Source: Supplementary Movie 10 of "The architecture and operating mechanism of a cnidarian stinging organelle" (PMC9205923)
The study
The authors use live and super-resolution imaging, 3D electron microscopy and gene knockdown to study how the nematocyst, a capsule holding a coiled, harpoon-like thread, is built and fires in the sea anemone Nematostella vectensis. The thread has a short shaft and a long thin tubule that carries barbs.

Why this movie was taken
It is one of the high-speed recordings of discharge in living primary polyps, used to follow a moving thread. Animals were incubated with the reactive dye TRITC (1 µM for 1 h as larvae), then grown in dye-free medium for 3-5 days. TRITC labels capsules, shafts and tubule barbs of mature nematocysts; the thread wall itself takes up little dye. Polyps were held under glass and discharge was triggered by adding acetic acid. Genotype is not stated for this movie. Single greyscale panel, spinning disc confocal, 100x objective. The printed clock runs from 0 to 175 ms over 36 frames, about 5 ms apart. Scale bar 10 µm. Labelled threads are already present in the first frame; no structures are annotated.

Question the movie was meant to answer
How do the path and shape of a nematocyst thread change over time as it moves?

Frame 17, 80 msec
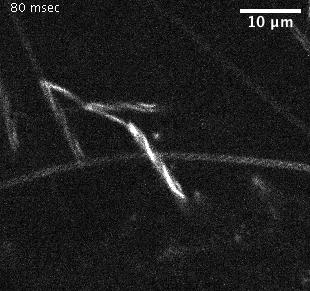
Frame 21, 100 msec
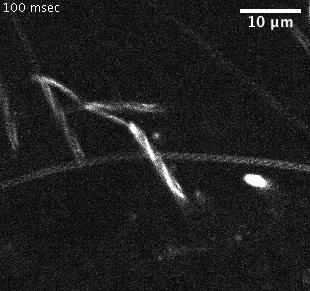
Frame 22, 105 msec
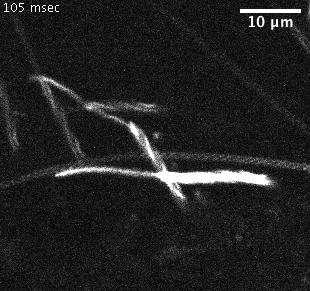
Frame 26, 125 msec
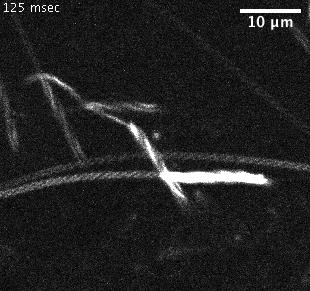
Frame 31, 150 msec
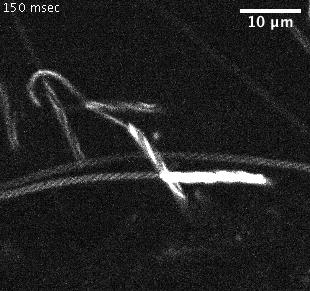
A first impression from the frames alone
Tubule advance is non-monotonic: burst, creep, near-stop, then renewed acceleration. Seen: path length jumps at 60 ms, creeps to about 100 ms, nearly stops by 125 ms, lengthens into a hook by 150 ms, then adds much more between 150 and 170 ms. Established expectation: pressure from a finite capsule should fall as the thread is expelled, so speed would be expected to decline. Inference: late acceleration suggests falling resistance, such as slipping free of a neighbour, or a continuing driving force such as water entry or elastic energy in the thread. It resembles stick-slip motion.

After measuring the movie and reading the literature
One creeping sting thread speeds up again
One sea anemone stinging thread crept forward for about 90 thousandths of a second with a brief near-stop, curled back on itself, and then grew about 25 micrometres in 20 thousandths of a second, a pace like that of two other threads measured.

A nematocyst thread grows by turning inside out, driven by capsule pressure and elastic energy. The first reader saw one thread burst, creep, nearly stop and speed up again. In 1 thread the pixels bear this out.

The shaft is out by 5 ms, but no tubule is labelled until 60 ms, when 13.3 µm is present. It then creeps at about 0.1 µm/ms, nearly stops at 125-130 ms, hooks to 23.4 µm by 150 ms and gains about 25 µm in 20 ms. A second trace agrees in shape, with late lengths up to 2.9 µm shorter. The tip advances into empty positions. It also dims during the creep, so depth motion probably hides some growth; steady growth would require about 17 µm hidden at 150 ms.

The cause is untested. Three-dimensional tracking, capsule volume and matched blocked and free threads are needed, and these movies cannot supply them. The burst is not unusually fast: it lies within the range of the 3 other threads measured in micrometres, while the creep is about 6-20 times slower. Resistance that later fell is therefore the simplest account. An old shaft crossed by the tubule is displaced during the creep and the displacement reverses as growth resumes, which shows contact. But that shaft overshoots its resting place and never returns, and the full burst comes about 20 ms later, so simple release from it is not supported. Renewed drive from water, matrix or piled-up inner tubule is not excluded. One late start and one slowing with restart do not make a stick-slip cycle.

No other movie repeats it: 0 of 4 movies, 1 of 6 threads followed. A Movie 6 thread speeds up about 2.4-fold without stalling. Movie 11 stops without restarting in about 50 ms and Movie 7 stops. Two untraced Movie 6 threads show little tubule for some frames after the shaft is out, so such delays may not be rare.

The source paper says the thread was possibly blocked and uses the movie for smooth 180-degree bends. Figures 2-4 give no length or speed trace; the peer review file notes missing kinetics. Fig. 1 and the supplementary figure pages were not opened; the call budget is spent. Length-time curves exist for myxozoan tubules and microsporidian tubes, without a stall and restart in the passages read. What is left as new is narrow: the time course of one obstructed thread that sped up again after about 90 ms of creep.

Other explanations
(1) Renewed drive (water entry, matrix flow, or release of inner tubule piled up behind the tip), about 25%. For: Movie 11's legend describes inner tubule moving on behind an arrested tip; proximal label falls during the movie, 615 to about 500 and to 370 in one frame at 160 ms, though it is noisy (458-557 at 130-155 ms) and later frames are contaminated by the returning tubule. Against: burst speed does not clearly exceed other threads. Not excluded, as capsule and pressure are not visible.
(2) Mainly projection or focus, about 10%. For: tip dimming in the creep. Against: steady growth predicts about 41 µm at 150 ms; 23.4 is seen, so 17 µm would have to be hidden and then reveal itself tip-first.
(3) Uneven eversion without an obstacle, about 9%. For: the Movie 6 thread speeds up about 2.4-fold with no seen stall. Against: 0 of 5 other threads followed stall and restart.
(4) Splice or timing artefact, about 1%. A second thread crosses much of the field at 100-110 ms while the first creeps (by eye).

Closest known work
Nearest: PMC9205923 (opened), the source, which already states the possible obstacle and the bends; left as new is the length-time course of one thread, with near-stop and restart. PMC5064783 (opened, keyword passages): length-time curves for myxozoan polar tubules at about 200 frames/s, fast extension then contraction; no stall and restart in the passages read. PMC10931468 (opened, keyword passages): length-time and peak velocity of microsporidian polar tubes, an unrelated organelle; none found in the passages read. PMC6722915 (opened, keyword passages): theoretical discharge model; none found. PMC4321713, PMC7526891, PMC10942582 not opened (titles and abstract openings only). Older nematocyst kinetics papers were not checked.

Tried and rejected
Rejected as main causes: duplicate frames, splice, focus entry. Discarded measurements: per-frame peak of 2.05 µm/ms at 165 ms (tip at 160 ms hidden); old-shaft row 92 and the horizontal old shaft late in the movie (tubule overlap); shaft rows 125-155 show no clear shift; Movie 7 late tip positions (clipped by the search box); end of the Movie 6 frame-330 thread (reaches image edge); one outlying Movie 6 tip at frame 207 at the lower threshold. Shaft-centre label rises from 147 to 160 at 150 ms, too small to build on. The second thread in the main movie was judged by eye, not tracked.

